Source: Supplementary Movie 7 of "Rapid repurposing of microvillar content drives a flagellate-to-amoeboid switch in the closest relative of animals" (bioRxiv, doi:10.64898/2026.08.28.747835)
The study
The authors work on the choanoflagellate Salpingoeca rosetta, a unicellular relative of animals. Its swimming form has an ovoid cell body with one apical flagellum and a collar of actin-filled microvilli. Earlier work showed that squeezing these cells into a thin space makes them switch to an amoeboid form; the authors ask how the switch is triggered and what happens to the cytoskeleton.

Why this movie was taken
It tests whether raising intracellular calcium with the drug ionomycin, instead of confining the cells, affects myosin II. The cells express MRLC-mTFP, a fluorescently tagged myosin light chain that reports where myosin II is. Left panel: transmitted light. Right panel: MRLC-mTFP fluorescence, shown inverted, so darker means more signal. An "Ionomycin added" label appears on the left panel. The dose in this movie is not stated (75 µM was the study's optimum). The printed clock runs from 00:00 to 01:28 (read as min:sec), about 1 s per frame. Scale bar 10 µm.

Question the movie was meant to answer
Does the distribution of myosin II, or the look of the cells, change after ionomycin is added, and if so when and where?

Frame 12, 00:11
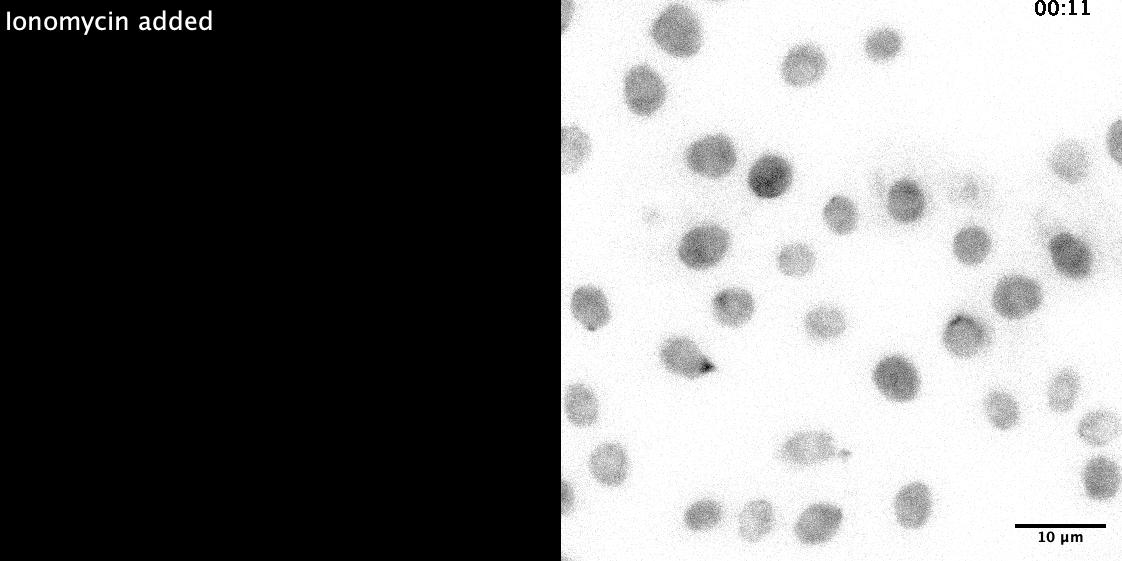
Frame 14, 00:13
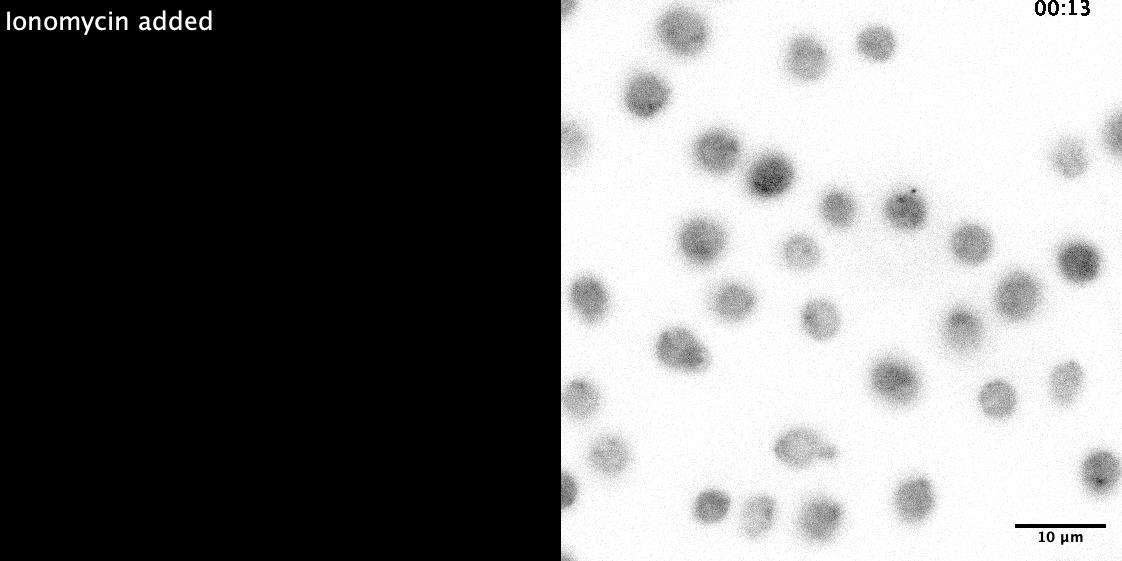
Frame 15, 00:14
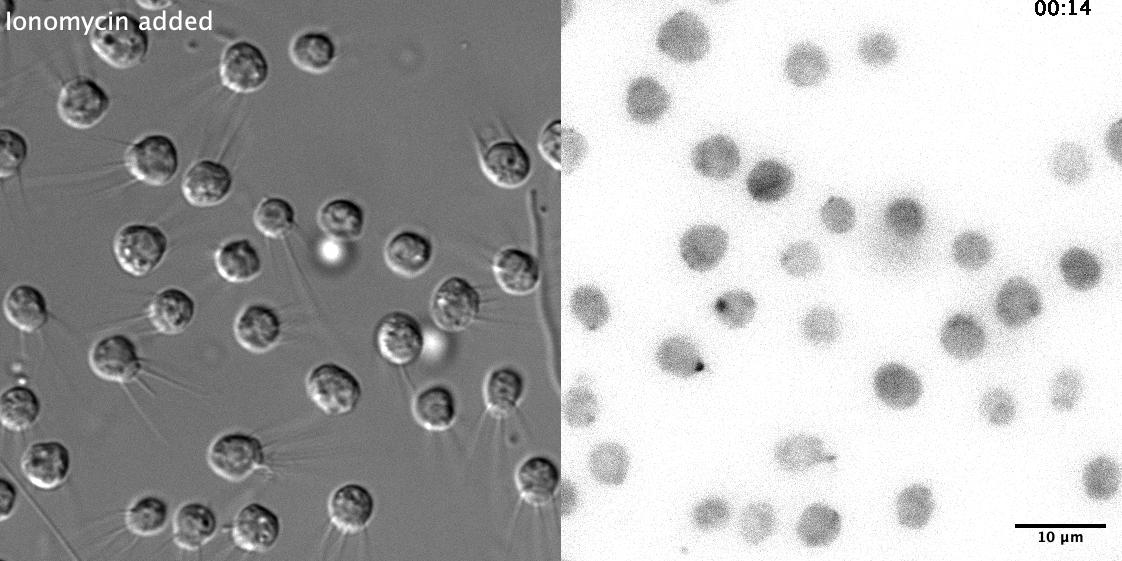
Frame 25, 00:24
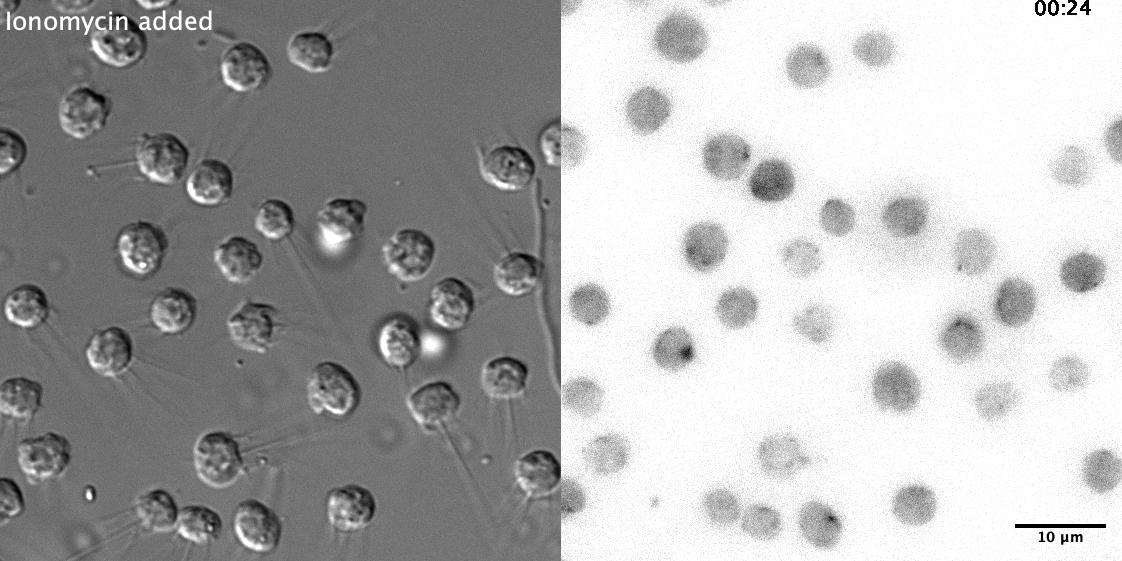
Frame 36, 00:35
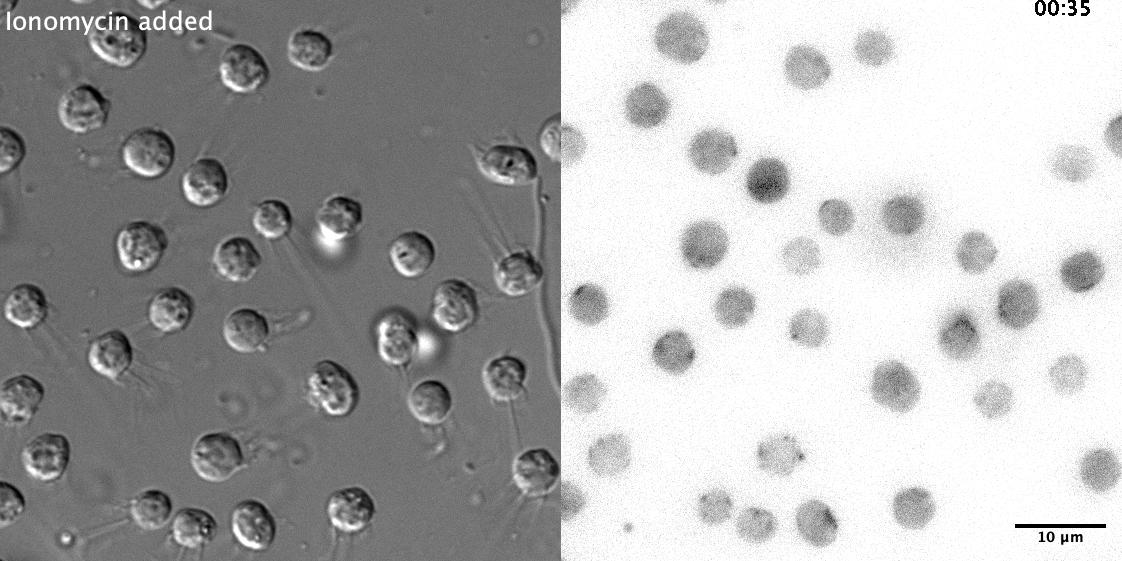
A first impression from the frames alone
Collars zip into a narrow cable, sometimes with a terminal knob, before collapsing. Seen: the spread microvilli of the later swelling cell draw into one straight, thin cable with a thickening near its tip at about 00:20-00:30. An upper-left cell carries a similar long process ending in a knob at about 00:20-00:27, which is lost by about 00:30. A third cell keeps a narrow cable to the end. This intermediate differs from simple shortening. Inference: actin cores may be stiff enough to bundle while contraction at the collar base closes the cone, or adhesive collar membranes may zip together, with the knob being gathered membrane or a curled flagellar tip. The cable could also be the flagellum left after the microvilli vanish.

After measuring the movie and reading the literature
The "zipped collar" cable is probably the flagellum
After a calcium-raising drug, a straight rod that is most likely the cell's single tail becomes visible in three choanoflagellates, and in two of them it shortens with a deformed tip; in the cells where the surrounding collar hairs can be followed, they stay apart from the rod instead of zipping into it.

Two tests that would settle this, a tubulin and actin label in the cable and a vehicle control, cannot be run on these movies. What follows rests on shape and movement.

A choanoflagellate carries one long flagellum in the middle of a cone of microvilli. The first reader saw a straight cable appear after ionomycin and proposed that the collar hairs had zipped together. The cable is real in all three named cells, and two of the three show a knob or thickening at the tip. The zipping is not supported.

In the upper-left cell a sharp line with a deformed tip is present at frames 21-28. It shortens from about 10 to 4 um by hand reading, then beads and disappears. In the cell that later swells, a line of about 13 um at frame 24 is about 8 um at frame 28 and a bent remnant by frame 33. The neighbour keeps its line to the end.

If the collar had closed into the cable, its edges should have moved onto it. Separate collar edges beside the cable are seen in three of four cells examined: two in this movie and one in Movie 5. In the upper-left cell the edges are about 61, 47 and 60 degrees apart at frames 21, 25 and 28, with the cable between them. In Movie 5 the edges shorten where they stand while the longer process remains. Two measurements go the other way: the upper-left collar narrows by about a third before widening again, and in the swelling cell one flanking line approaches the cable over frames 17-22 while the body turns and blebs. That cell stays undecided.

A similar straight process exists before the drug in both movies. The authors label flagellum and microvilli as separate lines after ionomycin in Fig. 2H, and expansion microscopy shows one thick tubulin flagellum amid separate microvilli. Fig. S5, the figure of this experiment, shows only myosin. Fig. 3 was not viewed.

The best reading is that the cable is the flagellum, held straight. That beating stopped, and that calcium caused it, are untested; refocusing or cell rotation may add to its sudden visibility.

What remains is small: two cells whose flagellum seems to shorten with a deformed tip within seconds. The nearest paper opened describes a bulge at the end of a flagellum retracting over seconds in Naegleria (PMC11772885); confined S. rosetta retract flagella within minutes (PMC7895527). Shedding or drug damage is nearly as likely, because both cells swell later.

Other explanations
1. Microvilli zip into an actin bundle: ~6% overall; cannot be excluded in B, where one flanking line approaches the cable. Against: A and C keep separate flanks; Movie 6's actin collar walls shorten with no central actin cable, one cell; in Movie 5 the cable outlasts the collar. No actin label exists for any cell with a cable.
2. One microvillus, a small cluster or a retraction fibre: ~4%. Against: central position, length ~10-14 um.
3. Focus change or rotation brings an already straight flagellum into view: ~35% as a contributor, compatible with the main reading. For: bodies turn at f15-25 and straight processes exist before drug. Against: A's tip changes shape while in focus.
4. Knob is a drifting particle: <10% for A (changing shape at the tip over eight frames), ~40% for Movie 5, where free particles pass.
5. Loss in A and B is shedding or drug damage rather than physiological retraction: ~45%; both cells swell later and beaded remnants lie outside the cell.

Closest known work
Nearest opened: PMC11772885 (passages), Naegleria: a minority mode is retraction near-orthogonal to the surface over several seconds with 'a bulge visible at the end of the retracting flagellum throughout'. Same: seconds, bulge at the end of a shortening flagellum. Differs: organism, trigger (coverslip pressure), and no shedding there.
PMC7895527 (opened, passages), S. rosetta: under 2 um confinement most cells retract the flagellum within minutes while microvilli initially persist and scatter. Same organism, separate loss of the two parts. Differs: confinement; no tip knob in the passages read.
PMC4012994 (abstract only): microvilli fuse during phagocytosis in S. rosetta, nearest precedent for collar members joining.
PMC3554728 (abstract only): Chlamydomonas flagella release vesicles from their tips.
Left as new: only the sequence straight process, deformed tip, shortening, beading in 2 S. rosetta cells after ionomycin.

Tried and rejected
Collar zipping tested by arc kymograph: no convergence onto the cable in A, despite a transient narrowing; B not decidable and partly in favour of zipping; C's whole pattern turns with the body. The Movie 5 kymograph before drug was spoiled by the arc crossing the cell body, so only its stills were used. Automated length tracing gave no output. Looked for an actin-labelled cable in Movie 6: none present, so not a direct test. Searches for flagellar arrest, calcium-induced coiling and collar contraction gave no closer paper; the open corpus may lack it.

